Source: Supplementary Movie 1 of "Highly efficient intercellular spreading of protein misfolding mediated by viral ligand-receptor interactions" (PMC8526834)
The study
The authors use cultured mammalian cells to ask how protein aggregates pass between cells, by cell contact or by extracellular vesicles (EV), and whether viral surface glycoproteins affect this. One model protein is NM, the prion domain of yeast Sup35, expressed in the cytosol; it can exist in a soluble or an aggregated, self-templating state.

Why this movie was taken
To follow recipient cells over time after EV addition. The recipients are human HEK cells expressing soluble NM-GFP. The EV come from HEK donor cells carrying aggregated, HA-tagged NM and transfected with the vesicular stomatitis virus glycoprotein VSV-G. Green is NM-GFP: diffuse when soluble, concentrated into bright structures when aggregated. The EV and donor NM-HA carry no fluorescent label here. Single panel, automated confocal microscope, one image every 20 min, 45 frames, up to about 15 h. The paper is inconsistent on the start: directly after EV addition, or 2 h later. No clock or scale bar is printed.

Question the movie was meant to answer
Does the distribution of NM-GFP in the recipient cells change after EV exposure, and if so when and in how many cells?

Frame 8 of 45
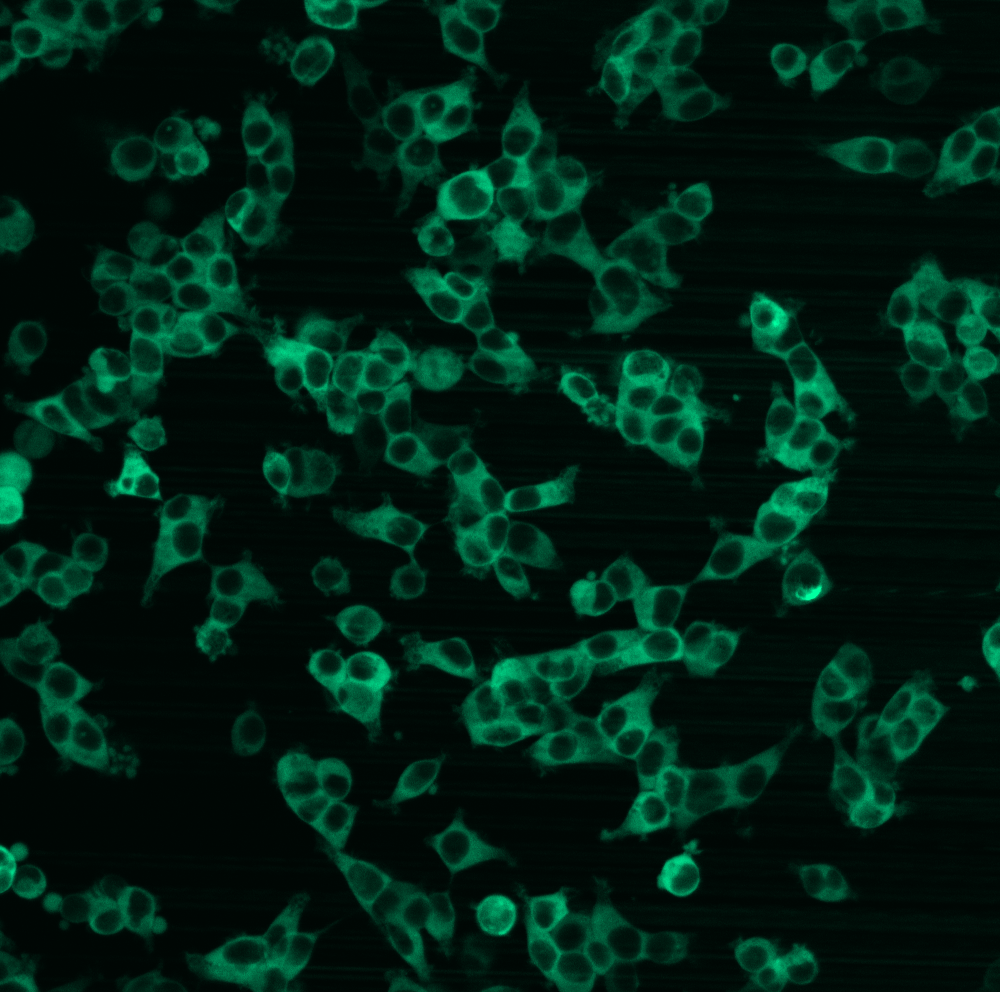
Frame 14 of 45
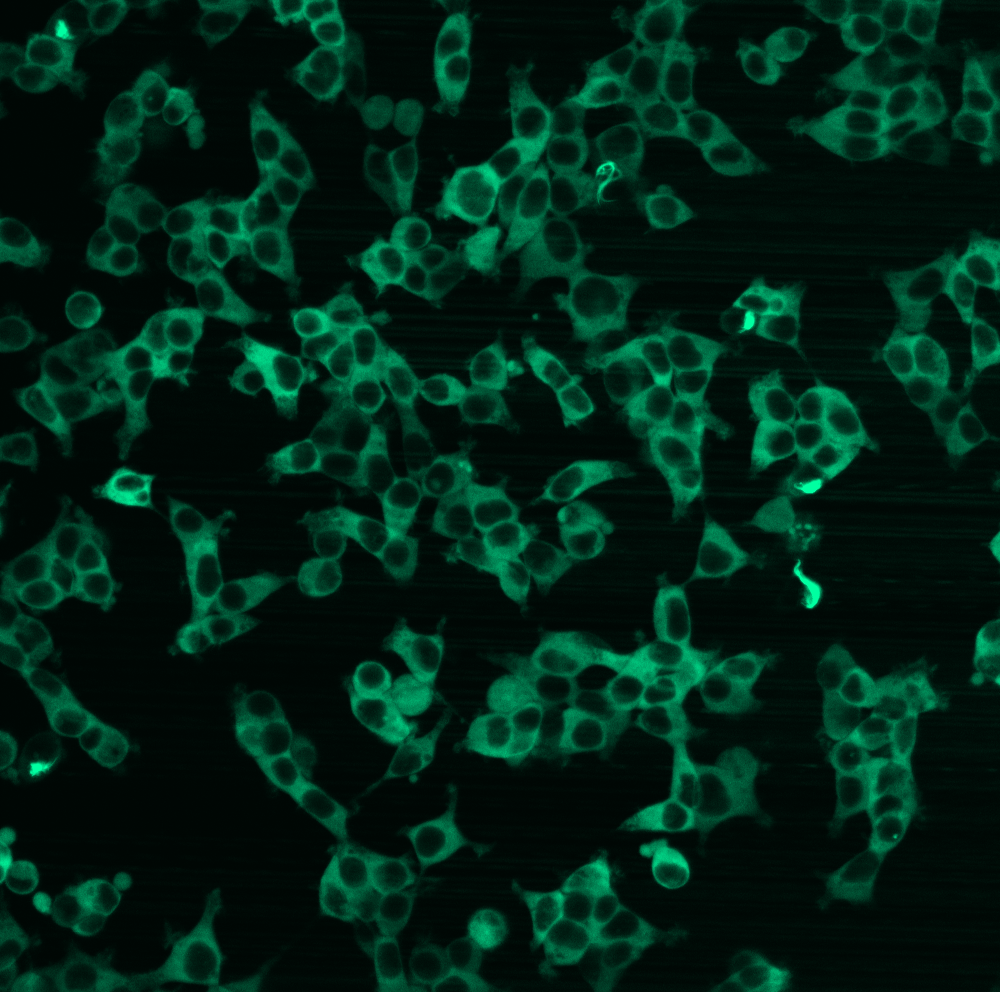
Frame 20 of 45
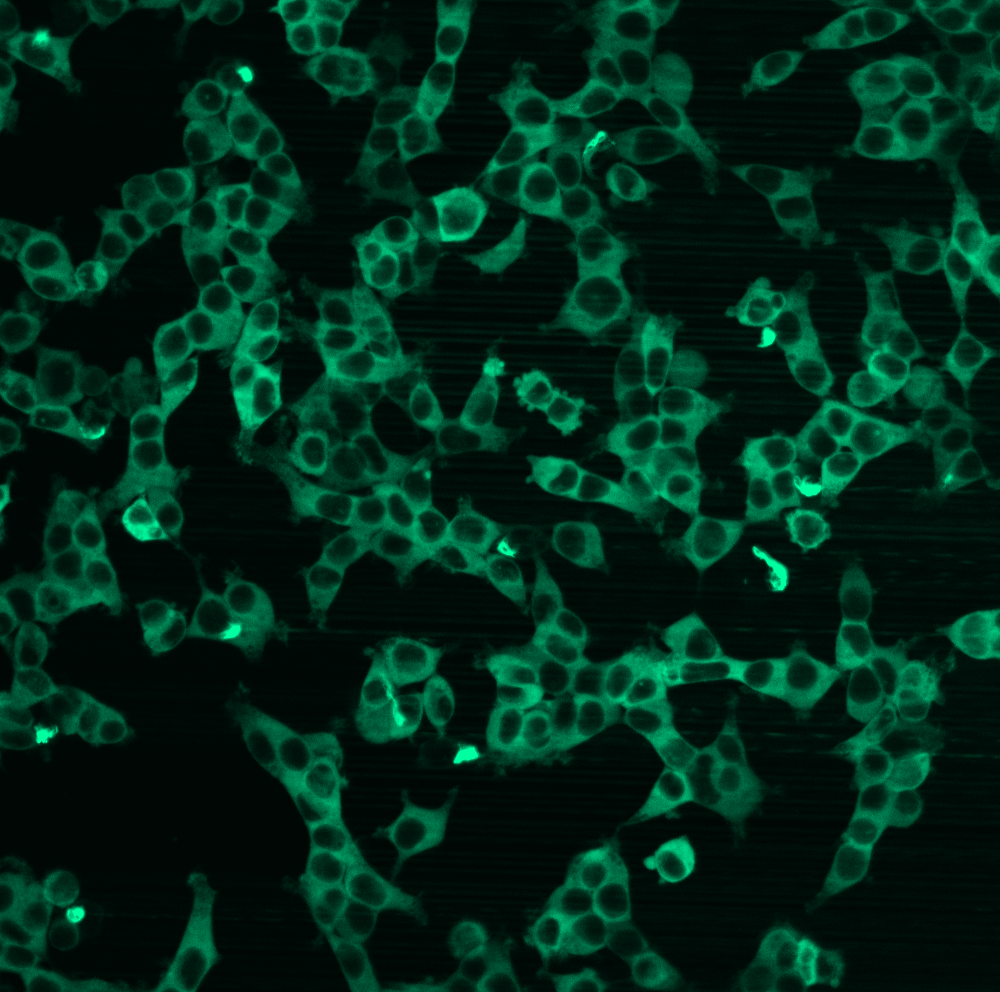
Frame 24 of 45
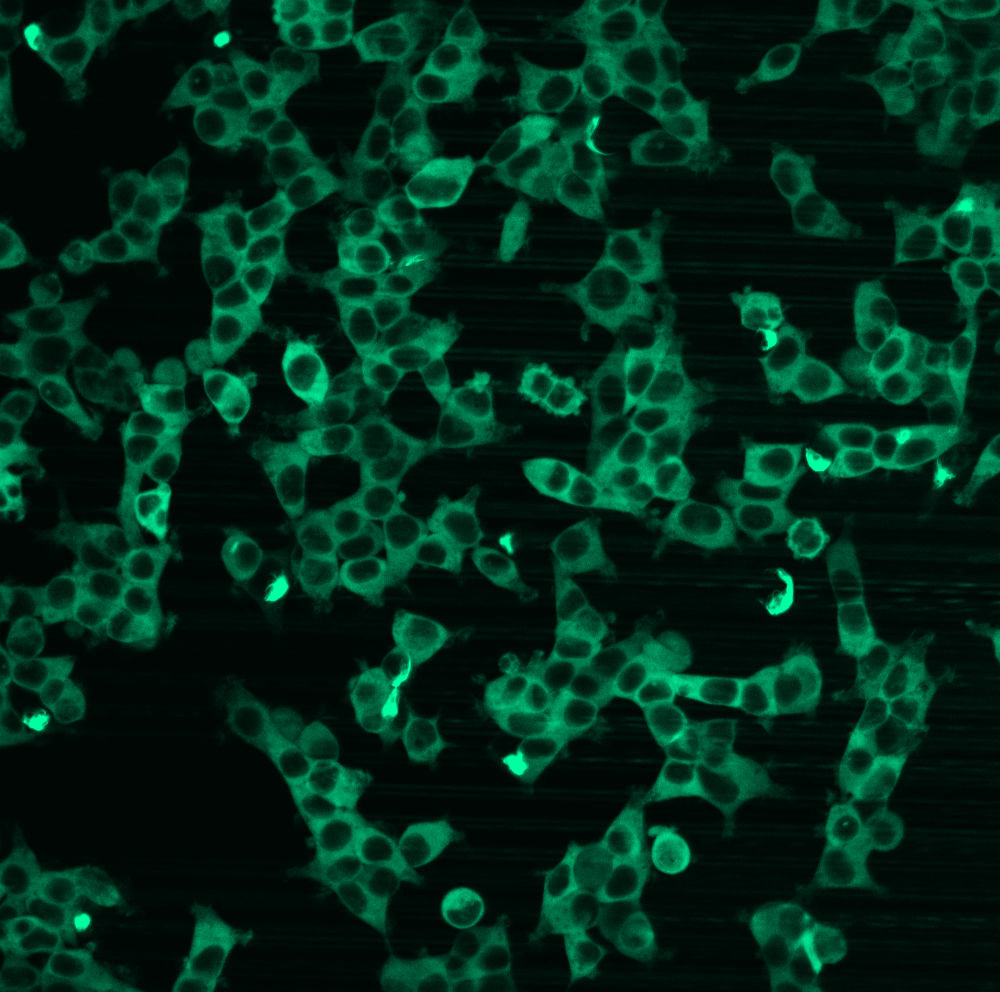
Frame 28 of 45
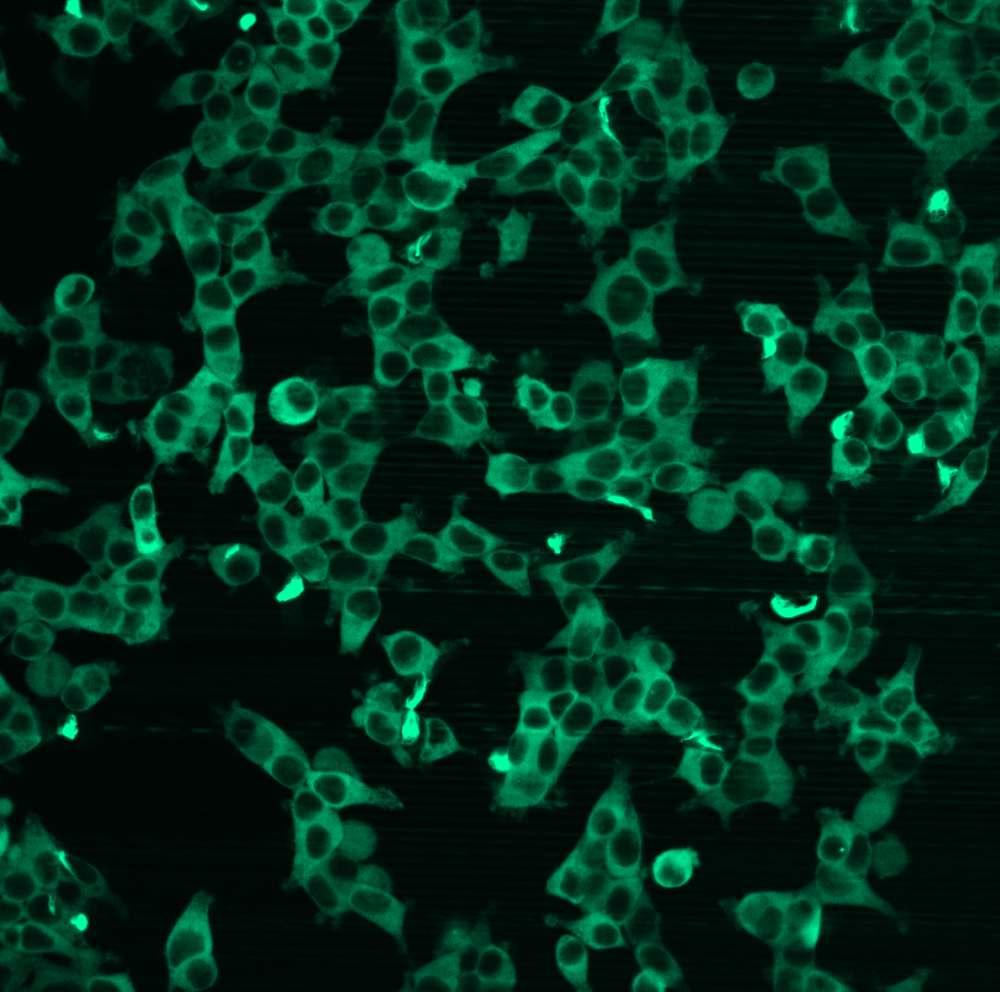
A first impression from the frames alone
Cells that bleb for hours all end up as converters. Seen: the pair with ruffled, blebbed outlines from about frame 7 and the spiky round cell from about frame 16 stay diffuse for hours, then all three form assemblies (the spiky cell around frame 29, the pair around frames 41 to 45). An early converter at the top of the right-hand chain also has a blebbed outline. This revises my earlier note that blebbing does not predict conversion: it does not predict early conversion, but every cell I followed with lasting blebs converted, against roughly one in eight cells overall. Inference: lasting blebbing could mark raised endocytosis or macropinocytosis, altered membrane lipids, stress that weakens chaperone or endosomal integrity, or early invisible oligomers that themselves disturb the cortex. The sample is very small and two of the cells are a touching pair.

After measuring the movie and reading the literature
Lasting blebbing does not reliably predict aggregate formation
Of eight cells followed that kept a knobbly, blebbing outline for hours, three clearly and two more probably led to protein aggregates while three did not, so the claim that all such cells convert is wrong, although a weaker link is not excluded.

The claim is that cells which bleb for hours all end up forming NM-GFP assemblies. The tests it needs, blind scoring of every cell, an adhesion or uptake marker and a no-EV control, cannot be run on this single green movie. What can be checked is whether the rule holds.

The three cells that inspired it were described accurately. A touching pair has knobbly outlines from frame 7 and converts at frames 40-45. A spiky round cell, in focus from frame 14, blebs to frame 26 and forms a bright cap at frames 28-29.

The word 'all' fails. A bright round cell at the bottom blebs, with pauses, for roughly nine hours and is still diffuse at frame 45. A round cell at the left blebs on and off for about eight hours and is diffuse at frame 44. The reader's fourth example is probably misassigned: by frames 11-13 the aggregate sits in a smooth, depleted body, while the blebbed cell against it stays diffuse to the end. A further spiky cell spreads and joins a group in which no new aggregate appears, though its identity is lost in the cluster.

Other evidence favours the reader. One blebber probably converts around frame 20, after a crowd; another divides and one likely daughter converts around frame 30. Counting these, five blebbers converted against about one expected (P=0.002-0.011), but that includes the cells that prompted the idea. The six held-out cells gave zero secure or two probable conversions against 0.6-0.95 expected (P=0.12-0.25). Power is low, scoring was unblinded and incomplete, one automatic score failed its controls and another discriminated weakly. Most converters were spread cells. A modest association is neither shown nor excluded.

The simplest explanation, about 75% likely, is that these cells were slow to attach: recipients were seeded only two hours before EV addition, and early frames hold many rounded cells, some of which spread or divide later. That cause is inferred. Apoptosis is unlikely as a general cause, because blebbers last for hours and one divides. Macropinocytosis, oligomers and altered membrane are untested; the paper finds clathrin uptake preferred, not exclusive.

Figure 3, the text, the peer-review file and the supplementary text do not discuss blebbing. The nearest opened paper, PMC4958257, filmed the same type of assay; its searched passages show no bleb match. With the rule refuted, little novelty remains.

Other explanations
1. A real but modest rise in conversion hazard in rounded, blebbing cells (mechanism untested). FOR: generous count 5 against 0.85-1.32 expected, P=0.002-0.011. AGAINST: includes the cells that prompted the idea; held-out P=0.12-0.25; two extra events have uncertain identity. About 20%.
2. Raised macropinocytosis or ruffling caused by aggregates or EV. FOR: reported for SOD1 and other aggregates (PMC4628302, abstract). AGAINST: no uptake marker here; the paper finds clathrin uptake preferred though not exclusive; blebs are not ruffles. About 5%, overlapping rival 1.
3. Apoptosis or toxicity. AGAINST as a general cause: blebbers persist for hours and C divides. Under 5%.
4. Invisible oligomers disturb the cortex before assembly. AGAINST: A and H bleb long without assembling and B appears to respread; GFP alone cannot test it. Under 5%.
5. Imaging artefact. Blebs are sharp and recur over frames, so not the cause; focus does explain the spiky cell's apparent start at f14.

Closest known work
Nearest opened: PMC4958257 (keyword passages). Same assay type, time-lapse of NM-GFP cells given exosomes, first induction at 3-4 h, aggregates passed to daughters; no match for bleb. Also opened by passages: PMC6607448, NM aggregates do not change N2a viability; no match for bleb. Abstract only: PMC4628302, SOD1 and other aggregates trigger ruffling and macropinocytosis, a related idea with the opposite order of cause; PMC9622425 and PMC4933440, exosomal tau seeding; PMC6391022, blebs occur in migrating, spreading, dividing and apoptotic cells. Left as new: only the unproven possibility of a modest association.

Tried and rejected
Automatic bleb score on isolated components failed on the known pair and spiky cell, not used. Local protrusion count separated weakly. Converter row 28 (f19) looked like cell C but is the chain cell above it. Ragged bright cluster near (380,240): the converter was a dim neighbour. Lower-right group near (790,960): too crowded and bright to score. D was flagged by the aggregate threshold but is only bright cytoplasm. Onset rows 23 and 24 have some knobbly neighbours or outlines and were not resolved; they could add to either side.

